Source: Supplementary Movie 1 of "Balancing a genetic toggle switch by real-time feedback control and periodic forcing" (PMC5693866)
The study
The authors put a synthetic genetic toggle switch in E. coli. Two repressors, LacI and TetR, shut off each other's gene, giving two stable states and one unstable equilibrium. aTc relieves TetR repression and IPTG relieves LacI repression. The authors test ways of steering the circuit with these inducers.

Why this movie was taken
It tests a proportional-integral (PI) controller that reads one cell's fluorescence and resets aTc and IPTG in real time. Red (mKate2, RFP) reports LacI; green (mEGFP, GFP) reports TetR. Left: bacteria in parallel microfluidic chambers opening into a flow channel; the arrow marks the controlled cell. All cells get the same medium. Bars give the IPTG, aTc and plain LB shares of the mix. Right: GFP against RFP, one symbol per measured cell, the controlled cell a star; dashed lines and grey point are the targets. Below: aTc and IPTG over the whole run. Cells were pre-grown with IPTG. Clock 0 to 16 h, about 5 min per frame; scale bar 10 µm.

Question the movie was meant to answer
How do red and green levels in the controlled cell, and in its neighbours, change over time under this feedback?

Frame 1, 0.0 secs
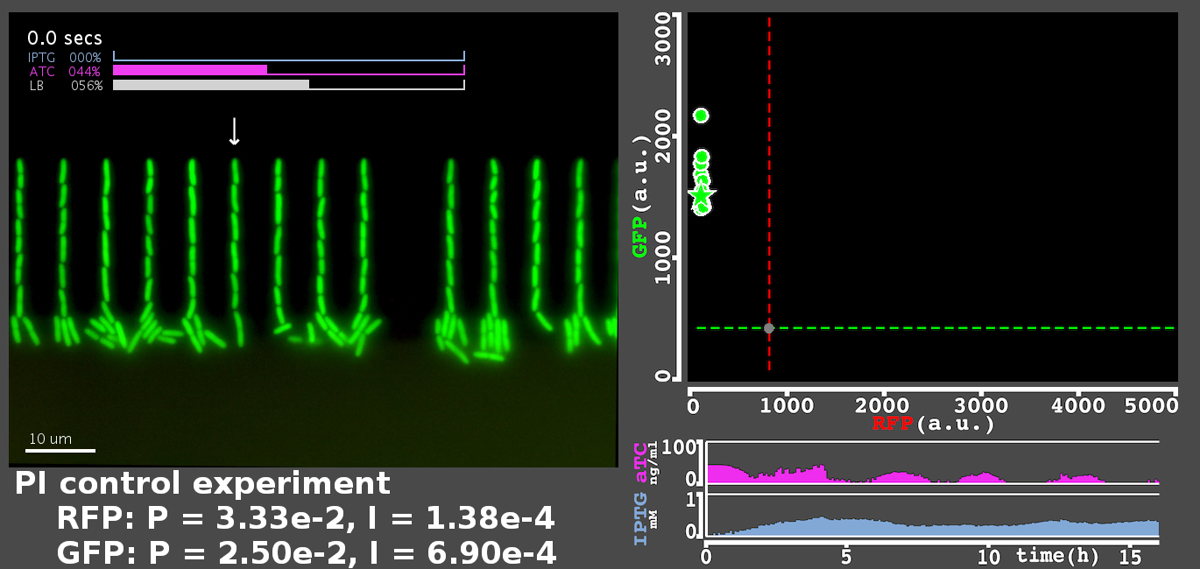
These E. coli carry a two-gene switch: LacI, reported by mKate2, shuts off the TetR gene, and TetR, reported by mEGFP, shuts off the LacI gene. Whichever repressor dominates keeps itself dominant by silencing its rival, so a cell normally settles into one of two states and its daughters inherit it along with the cytoplasm. aTc binds TetR and frees LacI production, while IPTG binds LacI and frees TetR production. The cells grow in single file, and division pushes daughters out of the open ends into the flow, leaving the cell at the closed end, beneath the arrow, available for long tracking. The experiment asks whether feedback can hold that cell between the two states, probably near the unstable equilibrium, and what neighbours do in medium tuned to someone else.

For now, every cell is in the TetR-high state, as expected after growth in IPTG, which disabled LacI. mEGFP spans about 1,400 to 2,200, showing variation within one state, while mKate2 is near 100. The controlled cell, at about 1,500 mEGFP, is far from its targets of roughly 800 mKate2 and 430 mEGFP. The controller therefore supplies 44% aTc and no IPTG, which should disable TetR and let LacI accumulate; no response is visible yet.

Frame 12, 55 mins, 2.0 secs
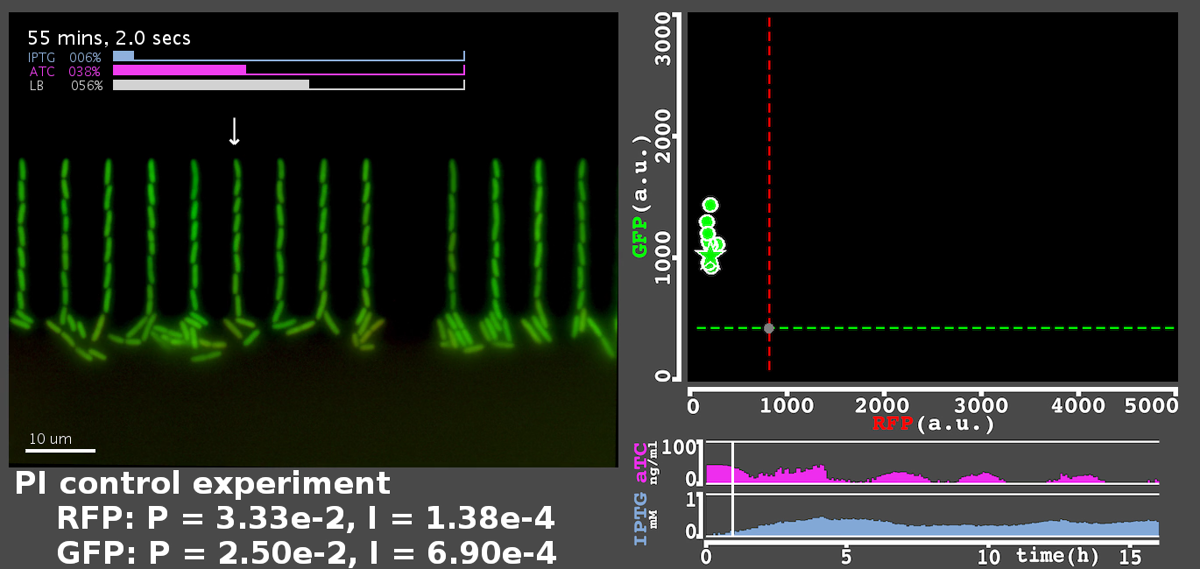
The cells are starting to leave the TetR-high state. mEGFP falls steadily from the first minutes, from about 1,500 to 1,000 in the controlled cell and from 2,200 to 1,400 in the brightest neighbour. This shared loss of about a third suggests that growth is diluting inherited protein faster than it is replaced. Halving would take over 1.5 h at this rate; if the cells double much faster, as E. coli usually does in rich medium, some synthesis continues. Without IPTG, residual LacI probably regained its grip early.

mKate2 stays near 100 for about 40 min, then reaches about 200, so aTc is now releasing LacI production. The lag probably combines aTc entry, LacI synthesis and mKate2 maturation. Cells at the open ends show the mixed signal most clearly, perhaps because they meet fresh medium first or grow faster.

The controller has eased aTc to 38% and introduced a little IPTG, tempering the push as errors shrink. Neighbours still move with the controlled cell.

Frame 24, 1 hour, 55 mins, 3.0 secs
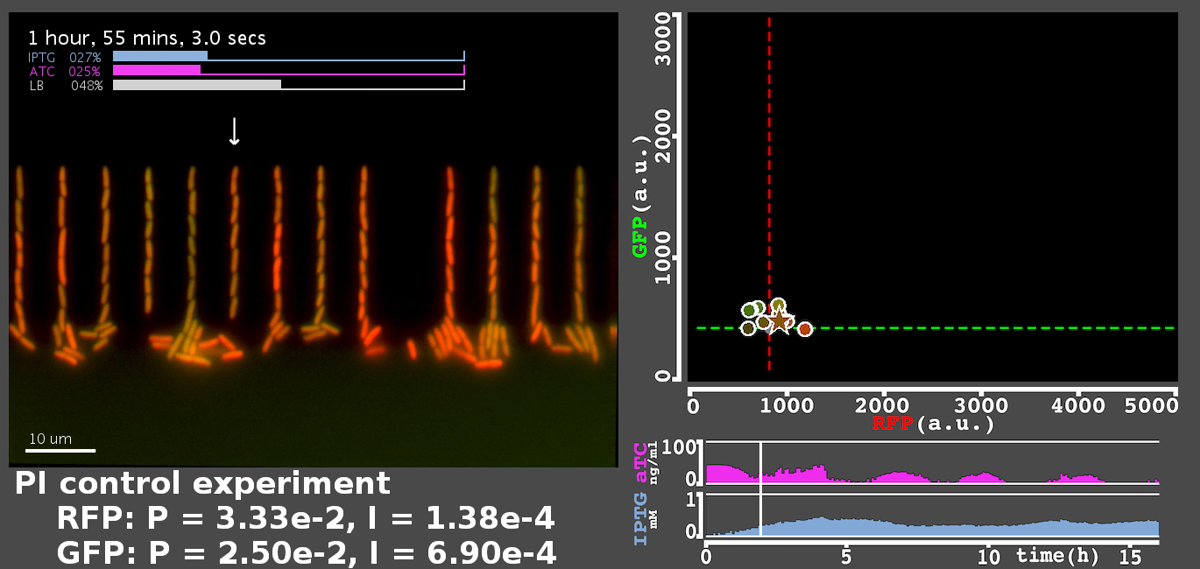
The cells have crossed from TetR dominance into a mixed state, because accumulating LacI is now shutting down TetR production. In the controlled cell, mKate2 climbs fastest between about 1:05 and 1:25, then slows near 910, while the mEGFP decline steepens to about 480. That late loss amounts to halving in about 40 min, plausibly close to dilution by growth with little synthesis left, whereas the slower early loss implied continued production.

Slower mKate2 gain fits aTc falling from 38% to 14%, which frees TetR to repress again, while IPTG rising to 27% weakens LacI. aTc has just rebounded to 25%, too recently to explain these levels. The cell is near target but still drifting, not yet held there.

Neighbours in the same medium now spread from roughly 600 to 1,200 mKate2, so small differences in repressor levels or growth may be being amplified. In several chambers, cells farther from the closed end still switch ahead of the innermost one.

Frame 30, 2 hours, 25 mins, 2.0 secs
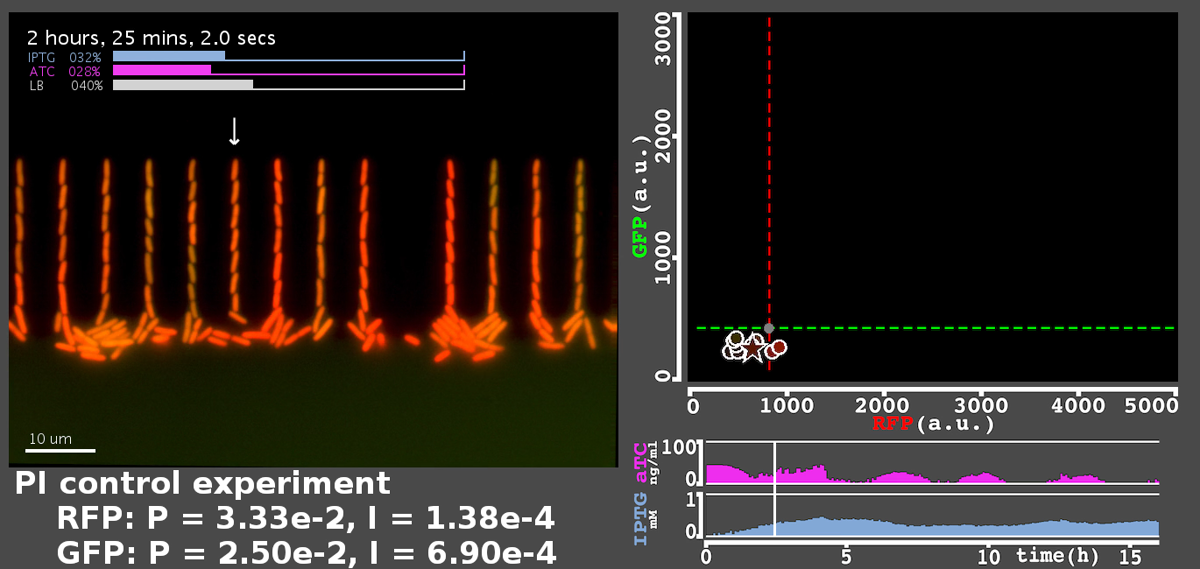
The controlled cell keeps tipping toward LacI, because LacI made under the earlier aTc now holds TetR production low while growth dilutes what remains. In the images its mKate2 brightens by about 40% after 1:50, while mEGFP dims by about a quarter and then steadies near 2:15, so a little TetR synthesis again matches dilution. The plotted readings disagree: mKate2 falls from 910 to 650, crossing target near 2:10, and mEGFP from 490 to 260. Every neighbour's reading sinks too, although in the images all of them brighten in mKate2. The readings have probably begun to run low in both channels, so their joint fall is not good evidence that both promoters are repressed.

Growth gives the dilution rate directly. Septa along the chambers move apart at a pace that means a doubling every 37–40 min, so protein whose synthesis stops should halve in that time. The reading's mEGFP halving, in about 33 min, is slightly faster than that.

IPTG has crept up to 32%, and aTc, after alternating near 17–24%, reaches 28%. The controller probably acts on these low readings, so it may be adding aTc to a cell that has already passed its mKate2 target. Neighbours keep about a twofold spread in mKate2.

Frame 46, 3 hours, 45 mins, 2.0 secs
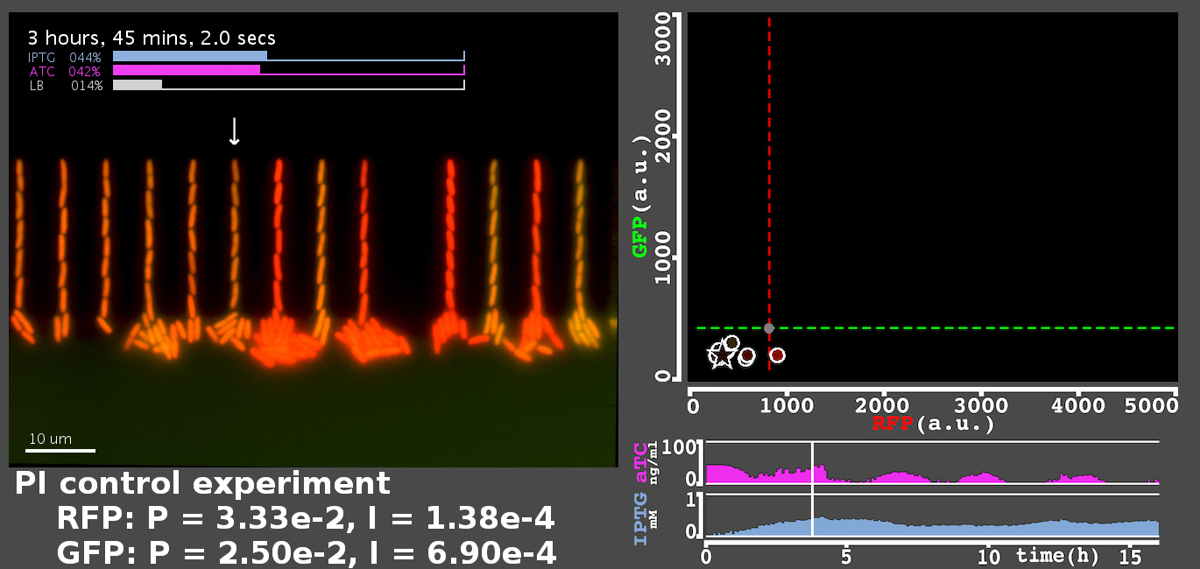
The toggle's bistability now shows between chambers: in identical medium some lineages lean toward LacI while others stay mixed. From 2:25 to 3:20 the most LacI-dominated neighbour climbs from about 900 to 1,200 mKate2, while most mixed cells stay near 450–650 with more mEGFP. Cells within a chamber mostly match, as expected when daughters inherit repressor from the chamber's innermost mother.

The controlled cell drifts slowly back toward TetR. In the images it loses about 15% of its mKate2 while mEGFP holds, so LacI synthesis falls slightly short of dilution and TetR synthesis matches it; rising IPTG, which weakens LacI, probably helps TetR compete. Its readings instead hold near 560–590 mKate2 until 3:20, then drop to about 345, with mEGFP at 210, and every measured neighbour's reading drops with it. The cells do not dim to match, stay equally sharp and keep doubling about every 38 min, so this shared dip is probably an error in the readings, not slower synthesis, faster dilution or lost focus.

The controller responds with IPTG 44% and aTc 42%. Yet the cell's mKate2 is at least as bright as at 1:50, when it read 910, so this aTc is probably pushing LacI further above target.

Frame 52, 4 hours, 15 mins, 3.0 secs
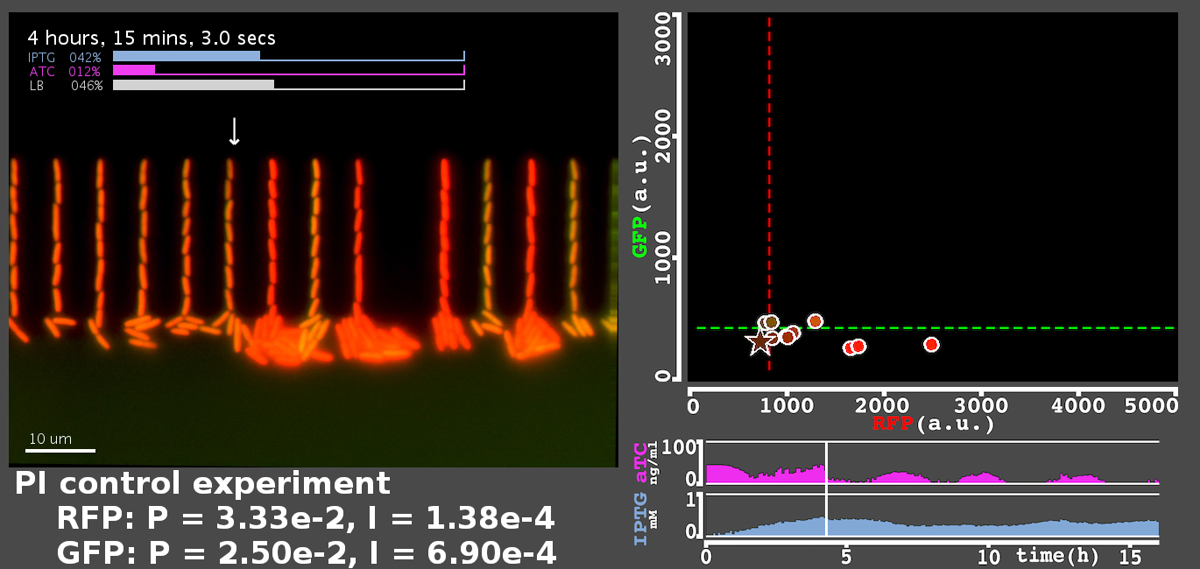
The cells hold a mixed state almost unchanged, with aTc and IPTG both high enough to weaken each side's grip. In the images the controlled cell's mKate2 and mEGFP stay within about 5%, so synthesis of both repressors roughly matches dilution at a doubling near 38 min. Several neighbours gain a little mKate2, up to about 15%, as expected while aTc disables TetR.

The readings tell a more dramatic story. From 3:50 the controlled cell climbs from about 345 to 725 mKate2 and from 210 to 317 mEGFP, and every measured neighbour rises too, the most LacI-dominated from 900 to 2,500. A gain of that size in half an hour would need a burst of synthesis in every lineage at once, and the cells where brightness can still be judged barely change, so most of this rise is probably the readings recovering from their earlier shortfall. The lineages' different LacI-to-TetR balances remain real, because cells in one frame share the same error.

aTc stays at 38–45% for most of the interval. As the mKate2 reading nears target, the controller cuts aTc to 12% and eases IPTG from 47% to 42%, probably too late, because the cell's brightness places its mKate2 above target already.

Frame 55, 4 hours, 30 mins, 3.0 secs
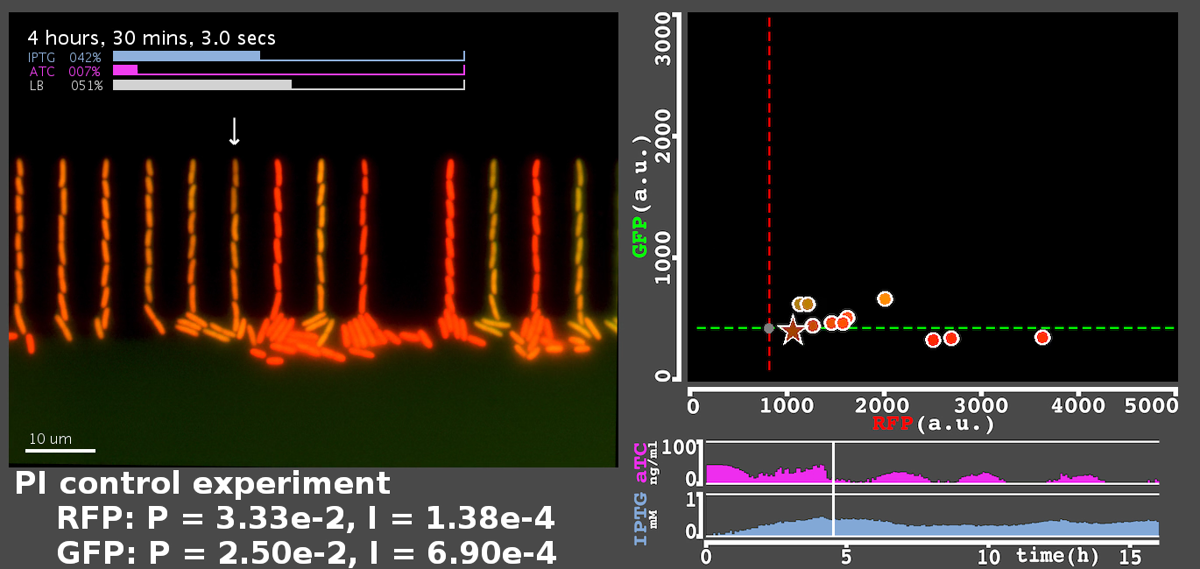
The controlled cell stays mixed and above its LacI target, and its readings now catch up with it. mKate2 reads from 725 up to 1,060, passing target near 4:20, and mEGFP from 317 up to 410, close to target. In the images neither reporter changes visibly, so the apparent overshoot is mostly a cell that was already LacI-rich being read correctly again. Steady brightness through continued growth means both repressors are still being made about as fast as dilution removes them.

aTc is only 7–13% throughout, with IPTG near 40%, yet mKate2 has not begun to fall. That probably reflects delay: aTc inside the cells must leave or be diluted, TetR must regain its grip, and mKate2 already made must finish maturing.

Every measured neighbour's reading gains mKate2 by nearly the same factor, about 1.4–1.5, and mEGFP by roughly 1.2–1.4, whatever its state; the most LacI-dominated reaches about 3,600. One factor across all states points to the measurement. The lineages still keep their distinct LacI-to-TetR balances, each largely shared along its chamber.

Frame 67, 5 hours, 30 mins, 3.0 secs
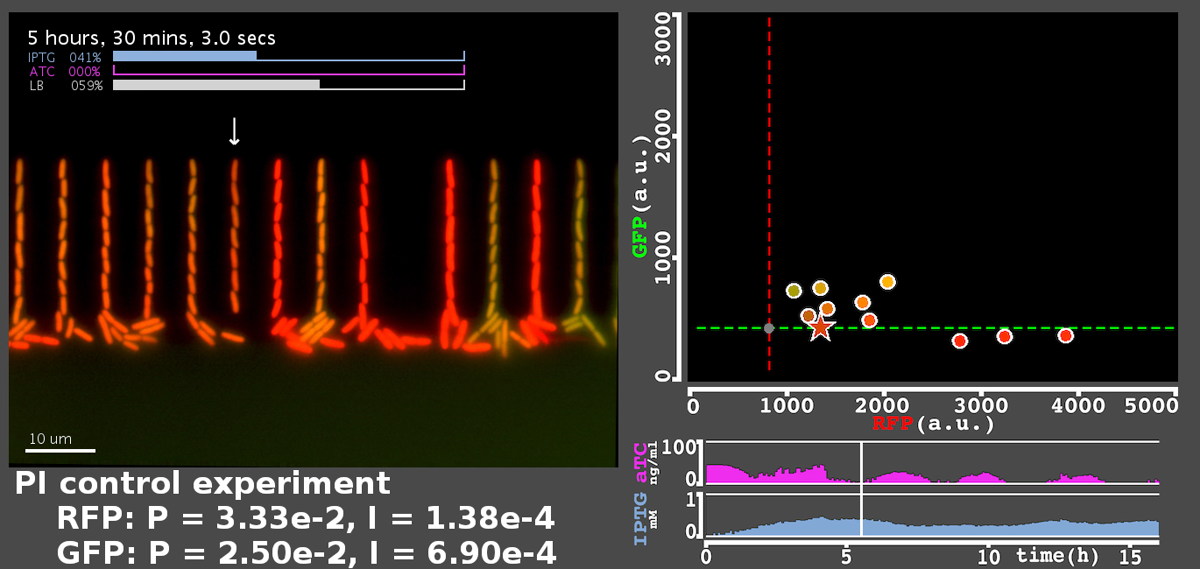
The controlled cell holds its LacI and does not shed it. Its mKate2 reads from about 1,060 up to 1,370 by 4:50, partly the readings finishing their recovery, since the images brighten only about 15% by 5:20. It then stays near 1,350, two thirds above target, while mEGFP holds close to its target at 410–450. Growth alone would have halved mKate2 in about 38 min, so LacI synthesis must still roughly match dilution even as aTc, already near or below 10%, is cut to zero. Probably there is too little TetR to repress LacI firmly, with IPTG near 40% keeping LacI leaky rather than disabled.

The joint rise in both readings also ends near 4:50. Afterwards most neighbours lose roughly 10–20% of their mKate2, while mEGFP holds or edges up in several TetR-richer cells. These opposite trends cannot come from a reading error common to both channels or from growth rate, and fit TetR regaining activity as aTc clears. The most LacI-dominated lineage slips only from about 4,350 to 3,870, so the chambers keep distinct states.

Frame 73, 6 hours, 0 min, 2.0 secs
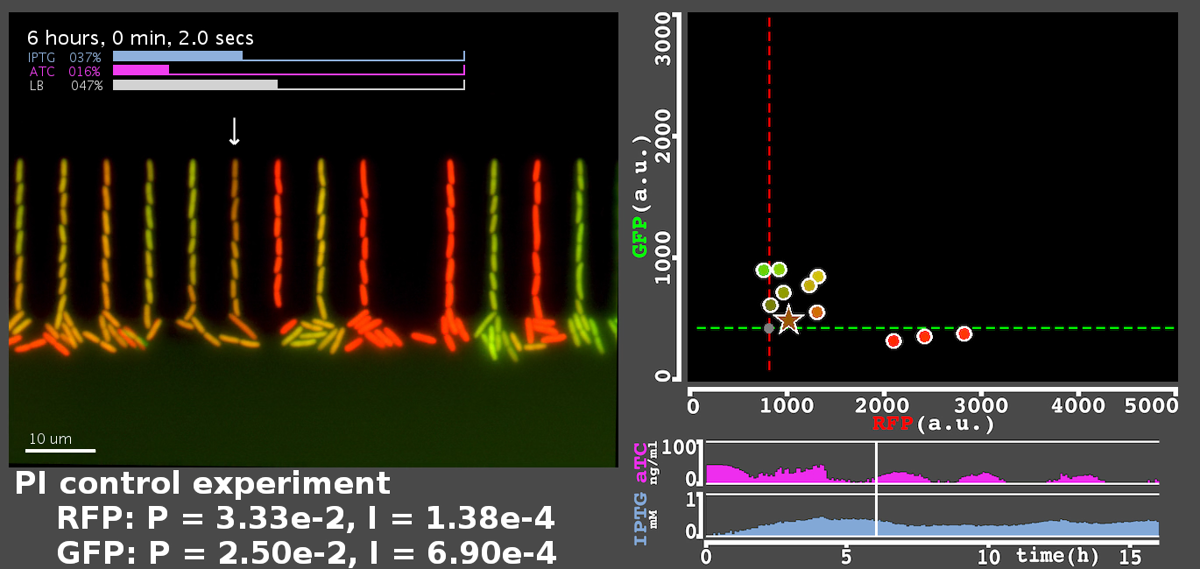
TetR is regaining control of the LacI gene across the population, so the controlled cell is finally shedding LacI. Its mKate2 falls from about 1,350 to 1,020, faster after 5:35, while mEGFP edges up from about 430 to 490. Cells here double about every 38 min, so dilution alone would have removed over 40% in this half hour; losing a quarter means LacI synthesis is reduced but not off. TetR has barely increased, so aTc clearance probably restored its activity; the earlier plateau now looks more like delay than TetR shortage.

Every measured neighbour loses about 25–35% of its mKate2. TetR-richer cells gain roughly 5–25% in mEGFP, and one now has more mEGFP than mKate2. In the three LacI-dominated lineages, mEGFP stays near 320–380, so their remaining LacI still holds TetR production down. These opposite reporter trends argue against a purely focus- or growth-driven change.

The controller is already restoring aTc in uneven pulses, to 16%, and easing IPTG to 37%; neither has yet stopped the mKate2 decline.

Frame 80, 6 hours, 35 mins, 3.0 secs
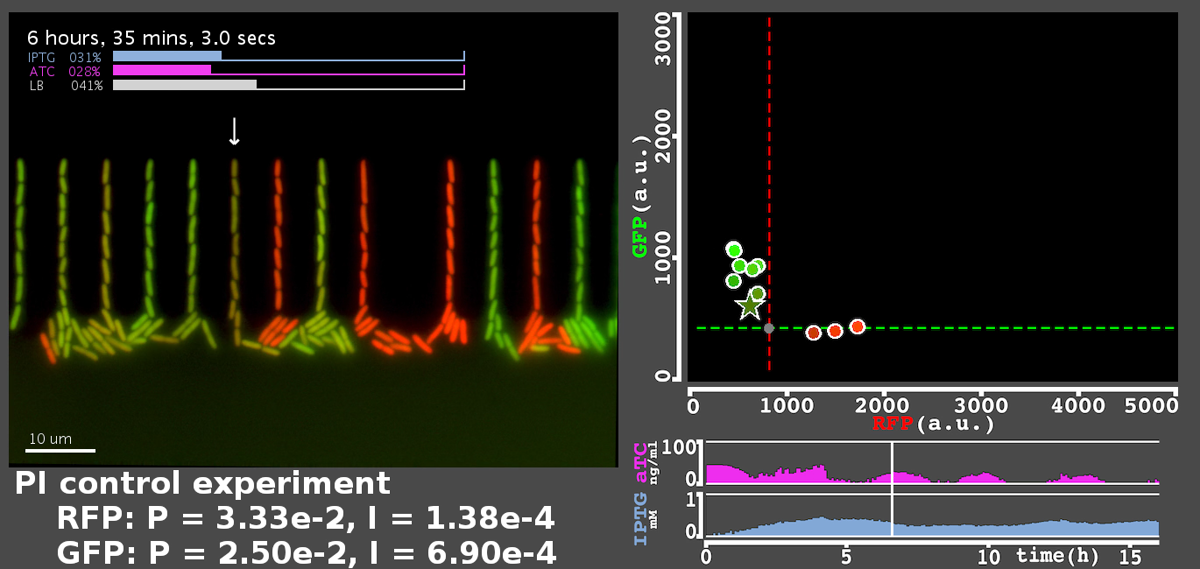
The cells keep tipping toward TetR: LacI is now made too slowly to match growth dilution, and its loss lets TetR production rise. The controlled cell passes through its mKate2 target at about 6:15 without stopping, falling from roughly 1,020 to 620, while mEGFP climbs from 490 to 610, about 40% above target. Its mKate2 halves in about 50 min, slower than the 37-min doubling of the cells, so some LacI synthesis probably persists.

All neighbours lose roughly 40–50% of their mKate2 while gaining mEGFP. In the three LacI-dominated lineages, mEGFP rises about 15–20%, to 385–435, so LacI's grip is now loosening there too, probably because its level is falling while IPTG still weakens it. These lineages nevertheless remain clearly separate, at 1,270–1,730 mKate2.

The controller raises aTc from 16% to 28% and eases IPTG to 31%, favouring LacI. mKate2 decline slows only slightly, consistent with the roughly 40-min lag of the first aTc response, though TetR's stronger hold could also delay recovery.

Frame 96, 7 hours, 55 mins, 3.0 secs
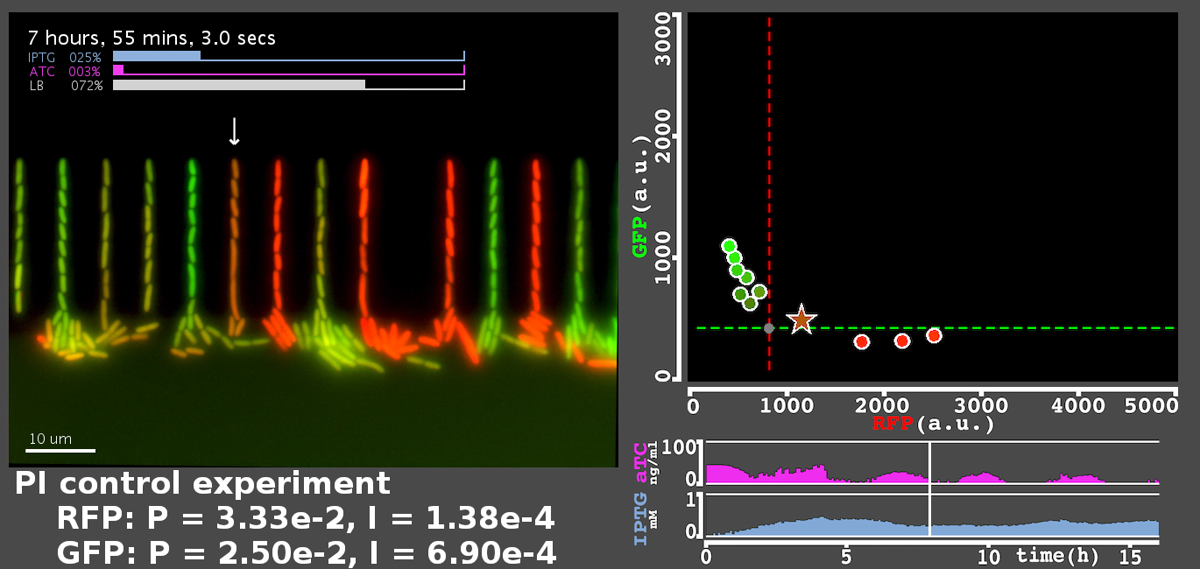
The controlled cell turns back from TetR and tips toward LacI, because aTc near 27% loosens TetR's grip while falling IPTG strengthens LacI. Its mKate2 holds near 600–630 until about 7:00, then nearly doubles to 1,150, passing its target around 7:25. mEGFP peaks near 660, then falls to 490, slower than the 37-min dilution by growth, so TetR is still being made at a reduced rate. The controller cuts aTc to 3%, mostly after 7:30, probably too late to prevent overshoot given the delays seen before.

The same medium acts differently depending on each cell's state. LacI-dominated lineages gain mKate2 by about 6:50, whereas TetR-richer neighbours keep losing it and gaining mEGFP until roughly 7:00–7:15, then recover mKate2 only modestly. More TetR presumably needs more aTc, or longer dilution, before LacI production resumes. This opposing drift supports the toggle's mutual repression amplifying differences. The controlled cell has moved across the gap between the two groups without settling into either.

